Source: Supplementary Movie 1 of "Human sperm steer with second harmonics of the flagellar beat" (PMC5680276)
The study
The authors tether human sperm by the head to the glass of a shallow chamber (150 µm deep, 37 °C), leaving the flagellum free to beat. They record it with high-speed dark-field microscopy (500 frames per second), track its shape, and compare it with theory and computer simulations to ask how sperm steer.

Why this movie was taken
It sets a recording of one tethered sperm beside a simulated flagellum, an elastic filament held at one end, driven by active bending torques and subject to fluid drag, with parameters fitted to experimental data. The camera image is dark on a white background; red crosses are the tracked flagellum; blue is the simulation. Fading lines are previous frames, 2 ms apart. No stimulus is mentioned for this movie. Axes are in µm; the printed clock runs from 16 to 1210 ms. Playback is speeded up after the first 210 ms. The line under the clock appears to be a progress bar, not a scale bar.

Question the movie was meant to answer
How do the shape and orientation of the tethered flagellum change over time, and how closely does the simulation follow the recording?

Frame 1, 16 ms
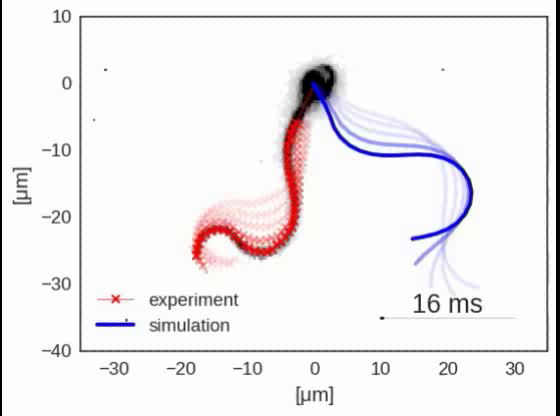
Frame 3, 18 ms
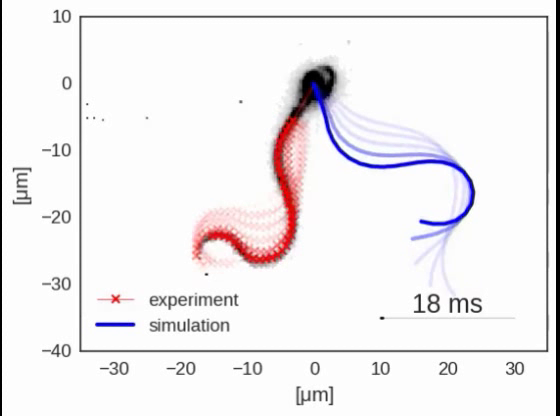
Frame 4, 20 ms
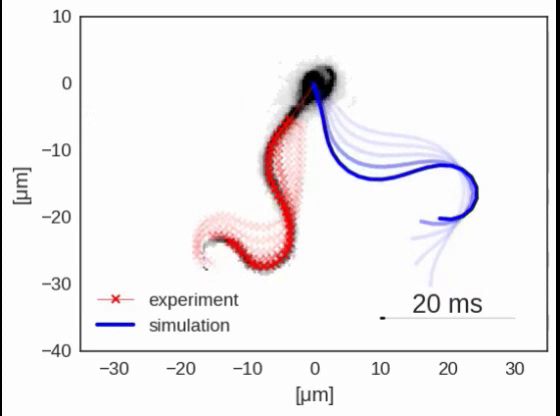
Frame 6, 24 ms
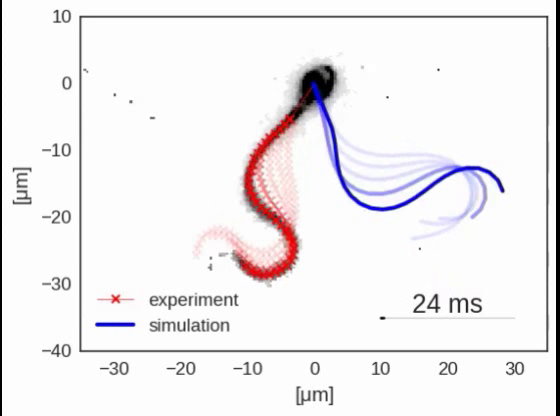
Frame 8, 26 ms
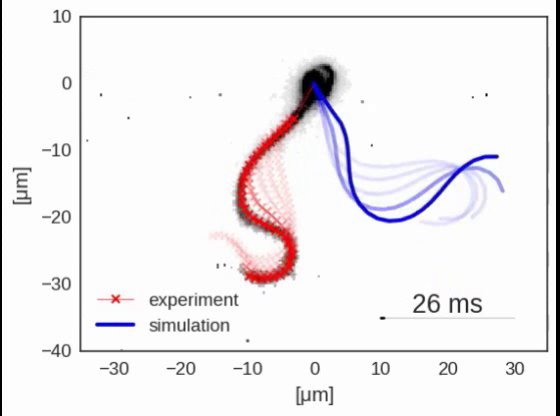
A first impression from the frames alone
Steering switches on after about 200 ms of balanced beating. Seen: the beat returns to the same side of the head for about six cycles, with direction constant within about 2° to 208 ms. From about 212-250 ms (frames 119-128) the whole pattern turns clockwise at about 50° per second and never reverses. The head outline turns with it. The simulated filament turns at a constant rate across the same interval, so the onset is not a product of the clock or of the playback change near 210 ms. Inference: either the tether began to yield, for example a static adhesion became a pivot, or the cell changed its beat from balanced to one-sided. The background mentions no stimulus. A spontaneous switch would be of real interest; a yielding tether would be a mechanical explanation.

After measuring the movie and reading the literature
Tethered sperm pauses briefly before turning
One sperm held by its head beats in place for its first few strokes and then starts to turn; the source paper already plots this pause, and what looks by eye like a second one later, so it is not a newly found steering switch.

A human sperm held by its head turns clockwise about the attachment as its tail beats. The first reader saw it beat in place for about 200 ms and then turn, and proposed a steering switch or a tether giving way. This is one event in one cell.

The slow start is real. With the beat removed, tail direction moves at -6 deg/s in the first 198 ms against a later mean of -65 deg/s; neck and head axis agree. Only 0 to 1 of 134 later overlapping windows is as slow, and none of 23 later six-beat stretches. The simulated filament keeps about -50 deg/s throughout, so neither the clock nor the playback change makes the pause.

The sharp onset at 212-250 ms is not supported. Direction drifts slightly the other way to about 120 ms, then reverses, and the 114-214 ms window at full time resolution already turns at -52 to -65 deg/s. Fitted onsets range from 118 to 220 ms. The first reader's own refutation, turning before 208 ms, is met in part.

The cause is untested. The head rocks about 15 deg per beat before and after and does not jump, which speaks against a rigidly stuck head coming loose, but not against an elastic or sticky tether. Tail mean curvature roughly doubles by about 550 ms, gradually; no change is resolved at the onset, and the tail already has a net bend during the pause. Beat frequency falls near the onset but varies as widely later. The second harmonic, the paper's steering variable, cannot be followed through the onset because sampling drops to 6 ms.

The source paper supplies the most ordinary reading. It reports that tethered sperm rotate at rates varying between 0 and 0.5 Hz, shows two example cells doing so without a stimulus, and ties rate to the second harmonic in 35 cells. Supplementary Fig. 6a plots the angle for the Movie 1 comparison over 2 s: the flat start is there, and by eye so is a second flat stretch at about 1.5-1.8 s. Neither is remarked on, and the 1 s filter used for rate curves would hide them. Movies 2 and 3 are simulations.

I judge a slow stretch of naturally varying rotation most likely (about 70%), with a tether effect the main rival (about 18%). The pause is unusual within this clip, which counts against calling it routine. It is already plotted, unexplained in detail, and of low interest.

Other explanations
(1) Sticky, elastic or yielding tether, about 18%. Needed test (torque or adhesion measurement) cannot be run. For: gentle adhesion at low albumin; no resolved beat change at onset. Against: the head axis already rocks by about 15 deg amplitude each beat during the pause and similarly just after (15.2, 14.6; 15.3, 16.6 deg), so it is not rigidly stuck; the head does not jump.
(2) Abrupt switch from balanced to one-sided beating, about 9%. Needed test: second harmonic at 2 ms through 150-300 ms; not possible in this file because sampling drops to 6 ms. For: mean curvature is larger later (0.0123 ± 0.0017 in 414-614 ms). Against: the rise is gradual to about 550 ms, and the tail already has a net bend during the pause.
(3) Playback-change artefact, about 3%. For: some fitted onsets fall near 210-220 ms. Against: turning starts within the 500 fps part; the simulation is constant.
Beat frequency falls from about 32-33 to 29 Hz around the onset, which favours some change in the beat, but it later ranges from 24 to 33 Hz per beat without such pauses.

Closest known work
PMC5680276 (opened; source, nearest): plots the same angle trace and reports rotation varying without a stimulus. Left as new: only the remark that turning begins after about 0.1-0.2 s.
PMC4354980 (opened, passages): mouse sperm tethered by the head, some spinning and some not, with spontaneous changes of spin direction. Differs: species; direction change by rolling, not a pause.
PMC6736438 (opened, passages): unstimulated free human sperm change behaviour about 6.4 times a minute. Differs: free cells, 1 s bins.
PMC8812456 (opened, passages): calcium oscillation and behavioural switching in progesterone-treated free human sperm.
PMC7616081 (not opened; abstract only): noisy beat intervals in Chlamydomonas.

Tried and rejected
My earlier statement that the pause is ordinary within this clip was dropped after; the case for variability now rests on the paper's longer trace and other cells. Sinusoid windows were replaced by tail-phase regression because beat frequency varies. Dating the second-harmonic change failed: errors of 0.002-0.016 per µm are comparable with the signal. The knot fit on the simulation is not a usable control, since it used the experimental phase. Curvature shift near the tip (-0.0034 to +0.0024) is within error. Standard errors and bootstraps ignore slow autocorrelation and are optimistic. The later flat stretch in Supp. Fig. 6a was read by eye, not digitised.

